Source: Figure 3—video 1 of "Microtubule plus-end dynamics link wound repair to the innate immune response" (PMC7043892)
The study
The authors use a short pulse of a 405 nm laser to make a small wound in the epidermis of living, levamisole-immobilised young adult C. elegans, and film what happens inside the cell. The main epidermis, hyp7, is one large multinucleate cell (a syncytium) under the cuticle; wounds are made in its lateral part. The study asks how the cytoskeleton takes part in repair and in the immune response to injury.

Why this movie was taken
To look directly at the microtubule network, together with actin, at a wound. There is a single two-colour confocal panel. Green: TBB-2::GFP, a beta-tubulin tagged at its own gene, labelling microtubules. Red: Lifeact::mKate2, which binds filamentous actin, expressed in the adult epidermis. No RNAi or drug is mentioned. An asterisk marks the wound site, according to the caption. The clock is min:sec and runs from 00:00 to 10:15, with distinct images about 15 s apart (inferred). Whether the 00:00 frame is just before or just after the laser pulse is not stated. Scale bar 5 µm.

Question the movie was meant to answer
How do microtubules and actin behave, in space and time, at and around a laser wound?

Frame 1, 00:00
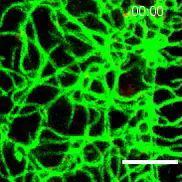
The filmed cell, hyp7, is a syncytium: many nuclei share one thin cytoplasm beneath the cuticle, so no cell borders divide the area around the wound and neighbouring cells cannot crawl in to close it. The cell must reseal its membrane and rebuild its cortex from within. From other work, epidermal microtubules here grow from non-centrosomal sites, serving as tracks for transport and helping to position organelles, while wounding triggers a calcium rise and assembly of an actin ring that closes inward. The laser wound tests whether microtubules also reorganise locally, and how their timing and position relate to actin.

At 00:00 the lateral epidermis holds a continuous, irregular microtubule mesh. TBB-2 marks curved bundles that branch, merge and wrap around tubulin-poor compartments up to about 3 µm across, probably large organelles or vesicles that exclude the cytoskeleton. A few dense, star-like nodes join many strands; they could be organising sites or just crowded bundles and cytoplasm, since the signal there is saturated. Filamentous actin is sparse, with Lifeact limited to small specks and a faint patch inside one compartment. No gap, tubulin accumulation centred on a wound, or actin ring is recognisable, so the cell is either unwounded or has not yet visibly responded.

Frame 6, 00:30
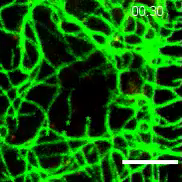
The laser has now hit hyp7. The microtubule mesh was intact at 00:15, and by 00:30 a dense cluster of bundles is gone, leaving a gap roughly 4-5 µm wide and about 6 µm long, so 00:00 was before wounding. The loss takes less than one 15 s interval and probably combines direct laser destruction with depolymerisation of severed microtubules, perhaps helped by calcium entering through the torn membrane. Released tubulin has not accumulated in the gap; it may have diffused away or leaked out.

Bleaching by the 405 nm pulse could deepen the darkness: a Lifeact focus at the gap's edge, present before the hit, also dims to about a quarter. Bundles around the gap have also shifted and now end as stumps, however, which suggests real disruption. The small asterisks on several ends are drawn annotations following microtubule tips, not tubulin. Tubulin signal more than about 6 µm from the centre hardly changes, so the damage is local. Lifeact shows no ring at the margin: microtubule loss comes before any visible actin response.

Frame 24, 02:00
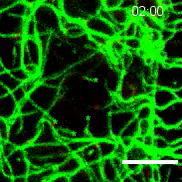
Microtubules around the wound are now regrowing as well as being lost, although the gap stays about 4-5 µm wide. By 00:45 the isolated strand inside it has vanished and a thick bundle at one margin has thinned, so disassembly continued just after the hit. Then free ends begin to explore: from 01:00 to 01:45 one extends roughly 1.5 µm toward the wound until it meets that thinned bundle, most simply by polymerisation, though sliding is possible. A neighbouring stump shortens and lengthens again without net gain, as expected of dynamic instability. Another thin, straight bundle now borders the gap, perhaps newly grown or pulled taut. A short, brighter microtubule end seen inside the gap from about 01:00 still trails a faint strand back to the margin.

Lifeact shows a new spot inside the gap, faint by 01:45 and clear at 02:00, the best candidate for early actin assembly. The speck beside the short microtubule is different: a focus lay at nearly the same place before the hit, dimmed at 00:30 and recovered by about 01:30, so it need not be a wound response. No ring exists yet, so microtubule regrowth visibly precedes one.

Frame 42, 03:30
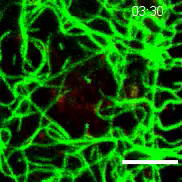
Actin is now assembling inside the wound, after microtubules had begun to regrow. Separate Lifeact spots become more numerous and brighter through 02:45, and from about then a haze rises between them. By 03:30 it spans much of the gap, with patches at opposite margins but no closed ring, probably an early meshwork.

Microtubules keep probing the same space. One stump lengthens by nearly 1 µm by 02:15, then shrinks back after 02:30, strengthening the case for dynamic instability. On the facing margin, a bundle reaches about 1 µm inward and its end touches a Lifeact focus by 02:30, withdraws about 0.5 µm by 02:45, and touches it again at 03:00 before bending into a hook, perhaps buckling against an obstacle or being bent by motors. The focus was already there at 02:00, before the end arrived, so the microtubule did not bring it. Contact could mean guidance or capture, but overlap alone cannot show which network directs the other.

Beside the wound, a thick bundle splays and recurves into a loop, probably by sliding and bending; similar remodelling may also occur without injury.

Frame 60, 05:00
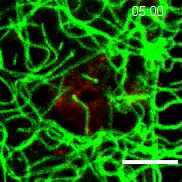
Actin is now organising around a core as microtubules push in toward it. The Lifeact haze brightens and, by about 04:00, leaves a clear hole roughly 1.5-2 µm wide, probably the membrane lesion or its plug. This is the first ring-like arrangement, though still diffuse and uneven. The hole has not visibly narrowed by 05:00, so closure is not yet shown.

A marginal microtubule that had hovered near 1-1.5 µm long through 04:30 then extends to about 4 µm by 05:00, a net 5 µm/min. Its base stays at the margin, so polymerisation is likelier than wholesale sliding. In unwounded adult lateral epidermis, growing plus ends move at about 0.35 µm/s, or 21 µm/min (PMC5053806), so this net advance is slow: the tip is probably held up by actin, or pauses and shrinks between images. It bends and reaches Lifeact foci beside the hole, perhaps guided or deflected by actin.

Meanwhile the hooked end is lost between 03:45 and 04:00, probably by depolymerisation, so contact with actin did not lastingly stabilise it. A bundle bridging that margin by 04:15 also thins by 05:00: regrowth remains selective, with loss alongside it.

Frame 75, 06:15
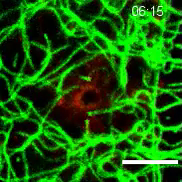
Actin is now consolidating into a true ring while microtubules around it keep growing and collapsing. Lifeact gathers from the loose haze into a distinct collar by 05:45-06:00. At 06:15 it is roughly 3 µm across, stronger on one side, around a rounder core of about 1.5 µm. The core is only marginally smaller than before, so this shows ring assembly more clearly than closure.

The long microtubule reached the opposite margin by 05:15, briefly bridging the wound beside the core rather than crossing it. After 05:45 it shrank from its far end to a stub of about 1.3 µm, most simply a catastrophe (a switch to rapid depolymerisation), so reaching the other side did not stabilise it. Meanwhile a bundle from another margin extended about 2 µm and now ends just outside the ring.

A bundle at the margin also bows around the wound. Microtubules may help deliver or position ring components, but the overlap in time does not prove it.

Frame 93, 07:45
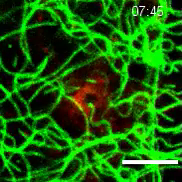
Actin is now closing the hole as the ring thickens. Lifeact within the wound nearly doubles after 06:15 while the collar's outer edge stays near 2.5-3 µm, and the core shrinks from about 1.5 µm to roughly 1 µm and becomes oval, although a microtubule tip covering one edge makes the size approximate. Rising actin behind a fixed outer edge points to inward assembly. That agrees with other work on this epidermis, where ring closure depends on CDC-42 and Arp2/3-driven polymerisation and non-muscle myosin opposes it (PMC7855202).

The collapsed marginal microtubule was rescued: its stub regrew at about 3-4 µm/min net, reached the opposite margin by 07:30, and now curves along the outside of the ring. A second one grew in from beside it and reached the core edge by 07:15. Its tip then stayed there while its shaft bent into an S and its contour lengthened, as expected if continued polymerisation or motor-driven sliding pushes against a blocked or captured tip. Actin or the lesion's plug could be the obstacle.

Meanwhile the bundle that had stopped outside the ring lost about 2 µm between 06:30 and 06:45, so proximity to actin does not ensure stability.

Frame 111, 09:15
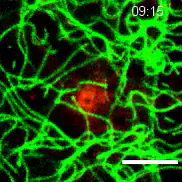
Actin is now growing inward to close the ring: the Lifeact collar brightens and its core falls steadily from roughly 1 µm to 0.5 µm by 09:00, while the outer edge stays at about 2.5-3 µm. Lifeact in the wound rises by about a third until 08:45, then levels off. A hole that fills while its outer boundary holds fits local assembly at the inner edge better than contraction of the whole ring, though turnover and some tightening cannot be excluded.

The S-shaped microtubule withdrew from the core edge by 08:00, so any capture there was brief and its tip was not needed for later closure. Microtubules instead come to lie along the ring's outside. The long curved one lost its attachment to the far margin by 08:45. By 09:15 another strand links that margin to the surviving shaft below the ring, and a short segment on the opposite side lengthens from about 1 to 2.5 µm after 08:45. The dense actin probably deflects growing tips sideways, but attachment to its edge is possible.

Away from the wound, strands gather into long parallel bundles, probably by zippering or sliding. The mesh there also changed much from one image to the next before the hit, so this is not necessarily a response to injury.

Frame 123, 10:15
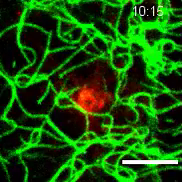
Actin has stopped gaining ground: the small core of about 0.5 µm persists, and neither its width, its contrast with the surrounding collar nor the total Lifeact in the wound has changed appreciably since 09:15. The collar stays about 2.5 µm across and has become a lobed, patchy mass. Assembly may now be balanced by turnover, or the remaining core may be blocked by a plug at the lesion. The frames cannot show whether the membrane has sealed.

Microtubules remain dynamic around this dense actin. The short segment that had lengthened along one side of the ring lost its roughly 2.5 µm by 09:45, consistent with catastrophe, while the bundle on the opposite side persists, so proximity to actin does not set stability.

Ends at the margin also grow away from the wound: one projected by 09:45 and was gone by 10:00, and another reaches about 2 µm by 10:15. The parallel bundles farther out merged or dispersed within a minute, so their gathering was transient. Microtubules surround the closing ring without rebuilding the original mesh.

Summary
Hyp7 is a syncytium, so it must repair a wound from within. At 00:00 TBB-2 marks a continuous microtubule mesh, with little filamentous actin. By 00:30 the laser has opened a local, microtubule-poor gap about 4-5 by 6 µm, probably by direct destruction plus depolymerisation. From about 01:00 microtubules extend back into it, alternating between growth and shrinkage as expected of dynamic instability. Actin follows: Lifeact spots multiply from 02:00 to 02:45, become a haze by 03:30, and surround a 1.5-2 µm core by about 04:00. By 06:15 they form a collar about 3 µm across. The core narrows to about 1 µm by 07:45 and 0.5 µm by 09:00, while Lifeact in the wound more than doubles after 06:15 and the collar's outer edge stays near 2.5-3 µm. That fits inward actin assembly better than contraction, in line with the CDC-42 and Arp2/3-dependent, myosin-opposed closure reported for this epidermis (PMC7855202). From 09:15 to 10:15 the core, collar and Lifeact total hold steady. Microtubules partly reoccupy the gap and lie along the actin's edge, but the original mesh has not returned. Membrane sealing cannot be judged.

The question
The movie answers this partly. For this wound the sequence is clear: microtubules are lost locally (00:00 to 00:30) and begin regrowing by 02:00, before any actin ring. They then grow toward and around the actin as it assembles (05:00, 06:15) and the core narrows (07:45, 09:15). Actin concentrates around the core, whereas microtubules mostly remain at its edge (10:15). The movie does not show that microtubules build, position or close the ring, or that actin guides them: contacts are brief, and the ring keeps closing after one tip withdraws. More than 6 µm away, the mesh changed about as much in the one interval before the hit as in most later ones, so that remodelling is probably ordinary turnover. One wound, without perturbation or an unwounded control, cannot settle cause.

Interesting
1. Microtubules are cleared from a region wider than the later actin-free core. Calcium or severing may spread disassembly beyond the membrane lesion, but laser damage or bleaching could also do so; a pre-existing Lifeact focus at the gap's edge dimmed at the hit and recovered within about a minute. The size mismatch is clear; its cause is uncertain. Test with a calcium sensor, a membrane marker and matched sublethal bleaching.

2. One microtubule tip stalls at the core edge while its shaft bends into an S (07:45), and later strands run along the ring. Net advances of 3-5 µm/min into the wound are also well below the roughly 21 µm/min reported for growing plus ends in unwounded lateral epidermis (PMC5053806). Dense actin or a plug may block or deflect tips, crosslinkers might hold them, or 15 s sampling may hide pauses and collapses. I am moderately sure of the arrest, but not of the mechanism. Test by tracking EBP-2 comets at faster rates while inhibiting actin assembly.

3. A short segment lies in nearly the same place inside the gap from about 01:00 to 09:30. Until about 02:00 a faint strand joins it to the margin; afterwards no steady link is visible. It lengthens to about 2.5 µm at 09:15 and is gone by 09:45. It may have been cut off and anchored, although an out-of-focus connection, or replacement by another segment, is possible. Confidence is low to moderate. Test with faster volumetric imaging, marking minus ends with PTRN-1 and nucleation sites with gamma-tubulin.

